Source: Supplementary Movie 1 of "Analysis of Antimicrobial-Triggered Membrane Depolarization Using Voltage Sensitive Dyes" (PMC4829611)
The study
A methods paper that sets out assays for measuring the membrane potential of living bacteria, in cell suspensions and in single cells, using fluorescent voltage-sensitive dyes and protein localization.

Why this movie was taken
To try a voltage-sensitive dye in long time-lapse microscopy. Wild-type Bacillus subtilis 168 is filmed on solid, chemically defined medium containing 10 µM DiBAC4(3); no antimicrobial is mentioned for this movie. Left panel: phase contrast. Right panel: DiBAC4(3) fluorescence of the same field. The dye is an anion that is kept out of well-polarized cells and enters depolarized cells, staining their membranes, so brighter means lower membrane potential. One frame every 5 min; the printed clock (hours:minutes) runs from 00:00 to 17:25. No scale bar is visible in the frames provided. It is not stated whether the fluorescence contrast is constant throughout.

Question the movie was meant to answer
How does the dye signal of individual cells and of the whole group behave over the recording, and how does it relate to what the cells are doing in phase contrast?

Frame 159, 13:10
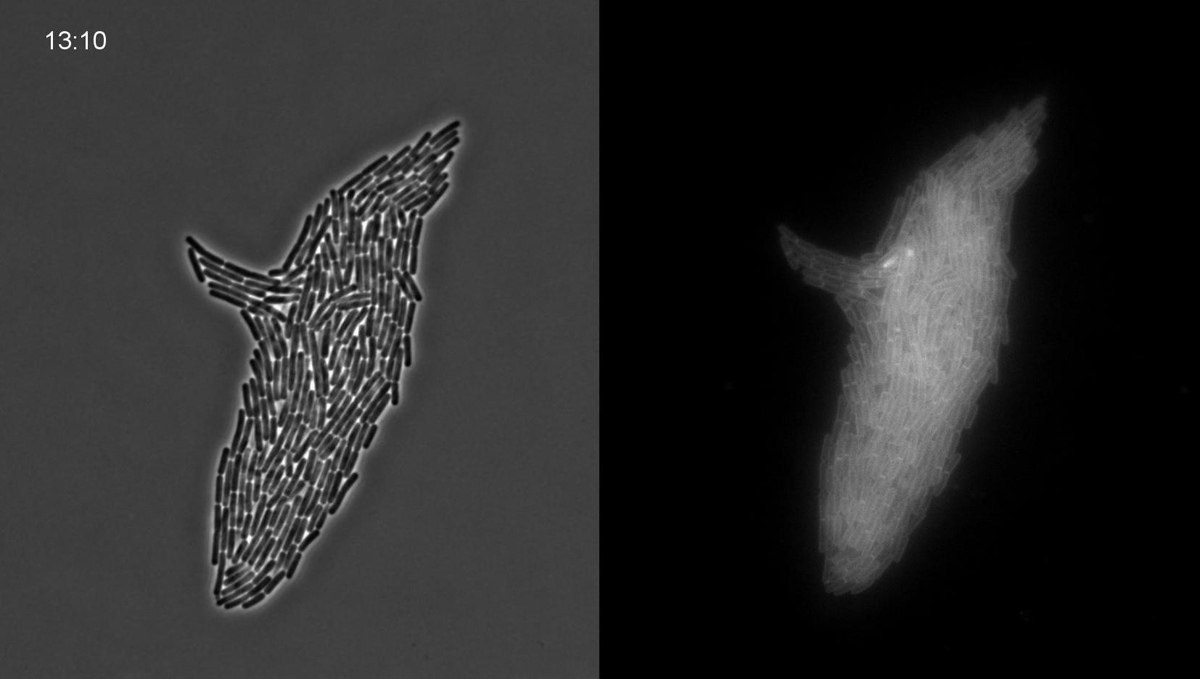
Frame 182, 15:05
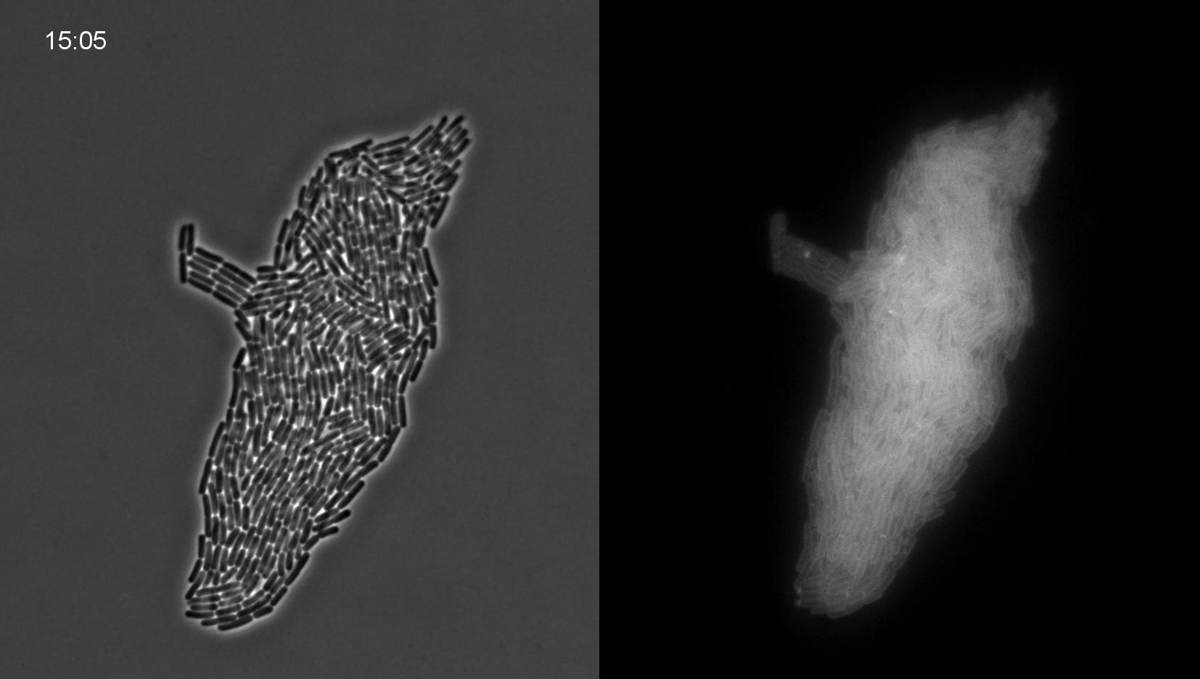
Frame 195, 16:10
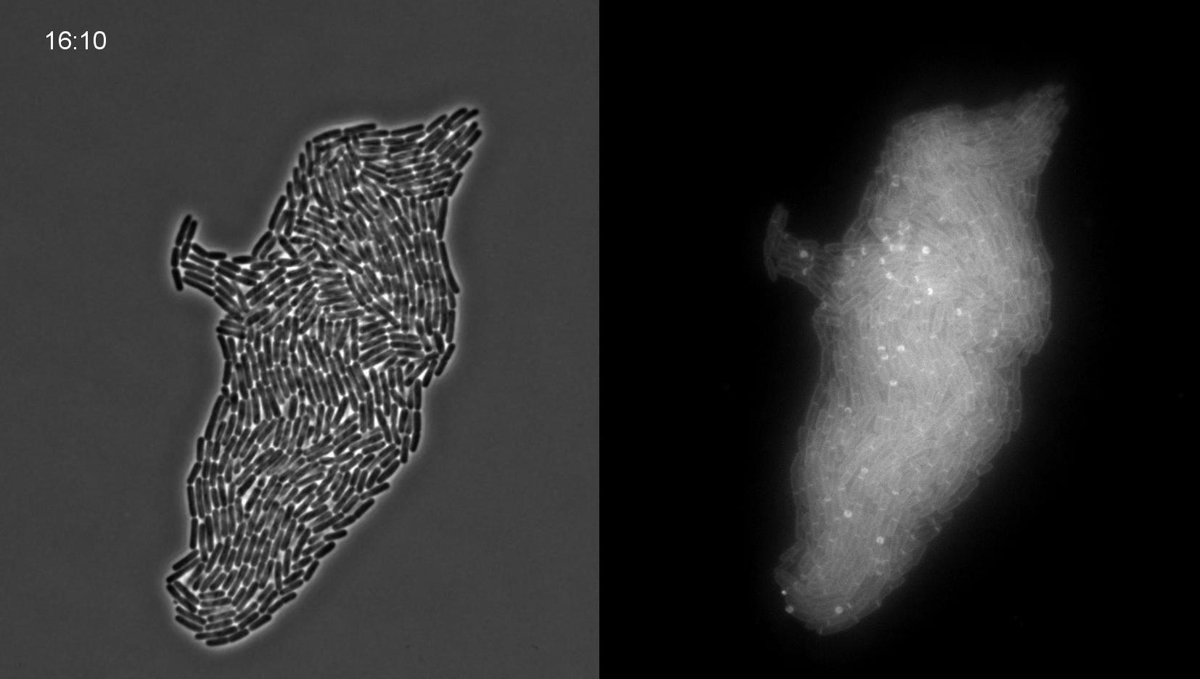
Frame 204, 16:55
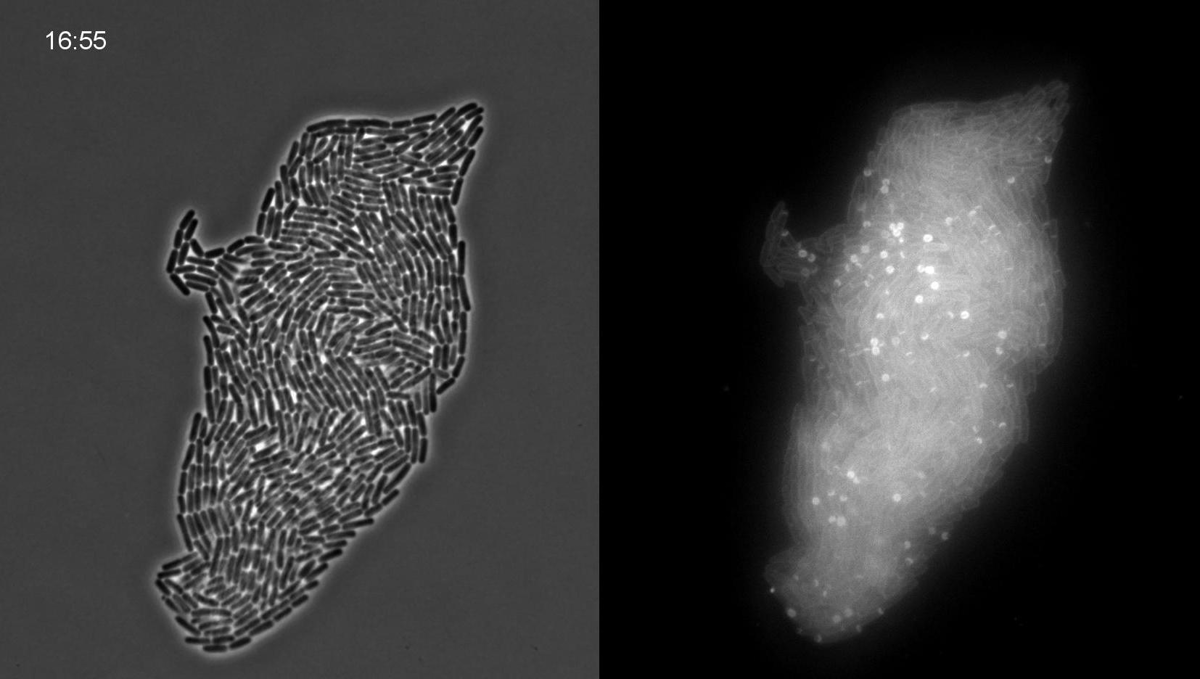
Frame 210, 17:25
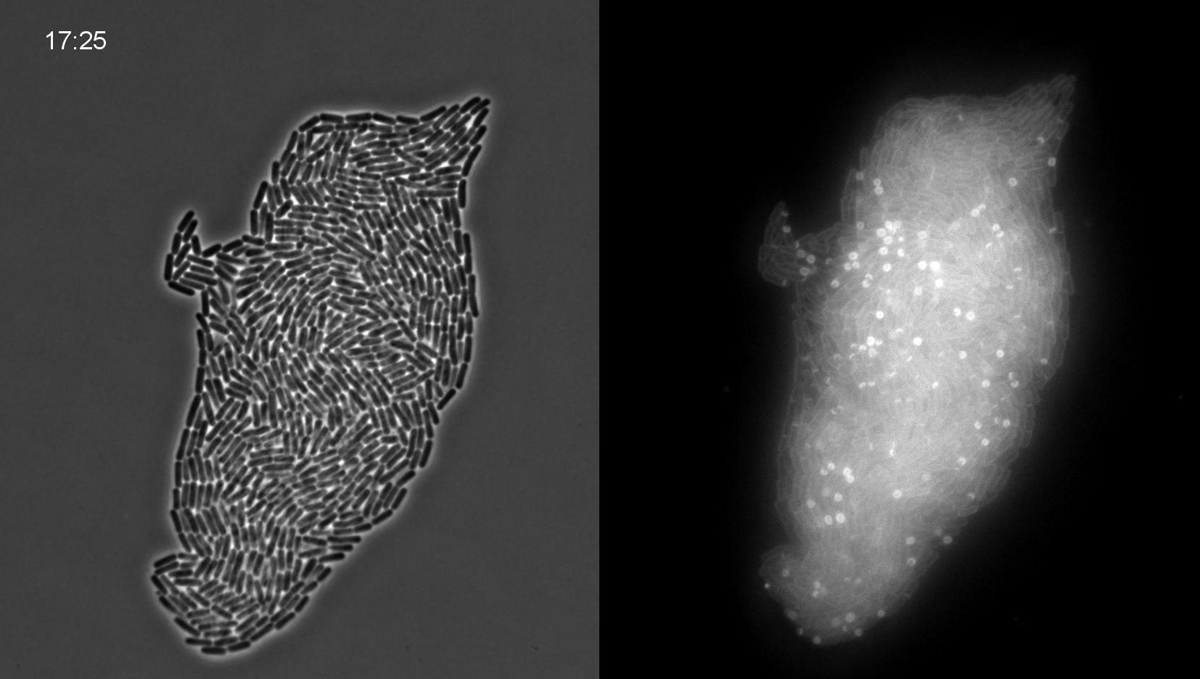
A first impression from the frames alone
Probable forespores become DiBAC4(3)-rich bars, cups and rings while the attached cells stay unfilled. Seen: from about 15:25 short bars multiply, turn into cups and then cell-width rings, and by 17:25 dozens stand far above the surrounding cells without filling them. Known: starving B. subtilis divides near a pole, and the mother cell then engulfs the small compartment, stacking several membranes. Inference: the dye marks polar septation and engulfment. The background does not mention sporulation. If membrane number does not fully account for the brightness, the forespore may hold a different potential from its mother cell.

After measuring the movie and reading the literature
Voltage dye outlines probable spores forming inside starving bacteria
As one Bacillus colony starves, a dye meant to report membrane voltage lights up short bars that curl into cups and closed rings over about 75-90 minutes, which is the expected picture of a mother cell engulfing its future spore and does not by itself show a voltage difference.

What cannot be tested comes first: there is one movie, one colony, no sporulation mutant, no second membrane dye, and no frame late enough to show finished spores.

Within those limits the bright objects are real. As the colony starves, short DiBAC-bright bars appear, bend into cups and close into cell-width rings. Spots more than 20 grey levels above their surroundings rise from 3 at frame 180 to 91 at frame 210. Looking through 63 long tracks by eye, about 46 show the full bar-cup-ring order, about 10 are unfinished or ambiguous and 7 do not fit. Integrated signal rises about four-fold and area about three-fold over 90 min, while peak contrast levels off after about 45 min. In the thin arm 6 of 6 objects sit at cell ends. Elsewhere the panels do not register well enough to say, and some objects at the lower tip fall at mid-cell in the overlay.

Two corrections to the first report: an arm cell already carries a bar at 14:05, and the sudden onset near 15:25 is partly a refocus.

The best explanation is polar septation and engulfment. A published FM 4-64 time-lapse gives about 20 min of septum curving and about 1 h for the membrane to reach the pole, close to the 75-90 min here. The shapes and timing are seen; the name forespore is inferred, strongly.

The suggestion that the forespore holds a different potential is untested. In the clearest case the ring is about 2.3-2.5 times its surroundings, which stacked, edge-on membranes could produce, and resolved rings are stained at the rim. Late peaks do exceed those in the growing microcolony, but display clipping and a mixed sample prevent a membrane count. A possible further clue, rings that dim at full size, failed its population test: 7 of 77 tracks drop, 22 step up, and several dimmed rings recover.

The source paper does not mention these structures. The movie legend notes a general loss of potential in stationary phase, and Figure 7 shows another colony ending at 10 h. Engulfment is well known; its appearance with DiBAC is a new case of a known kind. The practical point is a caution, and an inference: in sporulating colonies a DiBAC-bright spot need not be a depolarized cell. A 2019 study of electrical polarization in sporulation is remembered but was not retrievable here.

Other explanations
Forespore at a lower potential than its mother cell as a real contribution: about 20%, untested. For: DiBAC is a voltage dye and rings are the brightest membrane features. Against: resolved rings are rim-stained rather than filled, and stacking could give the brightness.
Ordinary division septa: under 3% for cups and rings, which close into cell-width circles; faint early bars alone could be septa.
Dead or depolarized cells or debris: under 3% for the bulk. The cell that brightens at 10:55-12:35 fills along its length and breaks into dots (supplied frames); 3 of 63 tracks are dots, possibly its remains or unrelated.
Refocus, bleaching or display gain as the whole explanation: about 2%. The refocus affects onset but not two hours of shape change.
Polar dye inclusions: about 2%. Hollow rings and cups argue against.

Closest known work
Nearest: PMC5158138 (opened), FM 4-64 time-lapse of B. subtilis engulfment, about 20 min of curving then about 1 h to the pole. Same sequence and similar duration. Left as new: only that DiBAC4(3), sold as a voltage dye, shows it too, in a growing-to-starving colony.
PMC6684271 (opened): cryo-ET and FM4-64 time-lapse of engulfment; no voltage dye in the passages read.
PMC11270862 (opened): TMA-DPH profiles across forespore membranes; not voltage.
PMC10670878 (opened) and PMC11695771 (opened): mother cell and forespore metabolism; no passage on membrane potential found for the terms searched.
PMC8670662 (opened): correction; its supplement title says FisB localization is not coupled to membrane potential. Parent paper not read.
From memory, not retrieved: Sirec et al., iScience 2019, electrical polarization in sporulating B. subtilis; it may already cover the voltage question.

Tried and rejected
Ring dimming as a general step: failed. Whole-colony phase/fluorescence registration: poor; local registration usable only in the arm. Ring brightness as a strict membrane count: rejected because background is clipped and the vegetative sample is mixed. Absolute brightness in the dense centre: saturated pixels and light from neighbours. Automatic ring-size selection also picked the old bright-cell remains and other non-forespore objects.

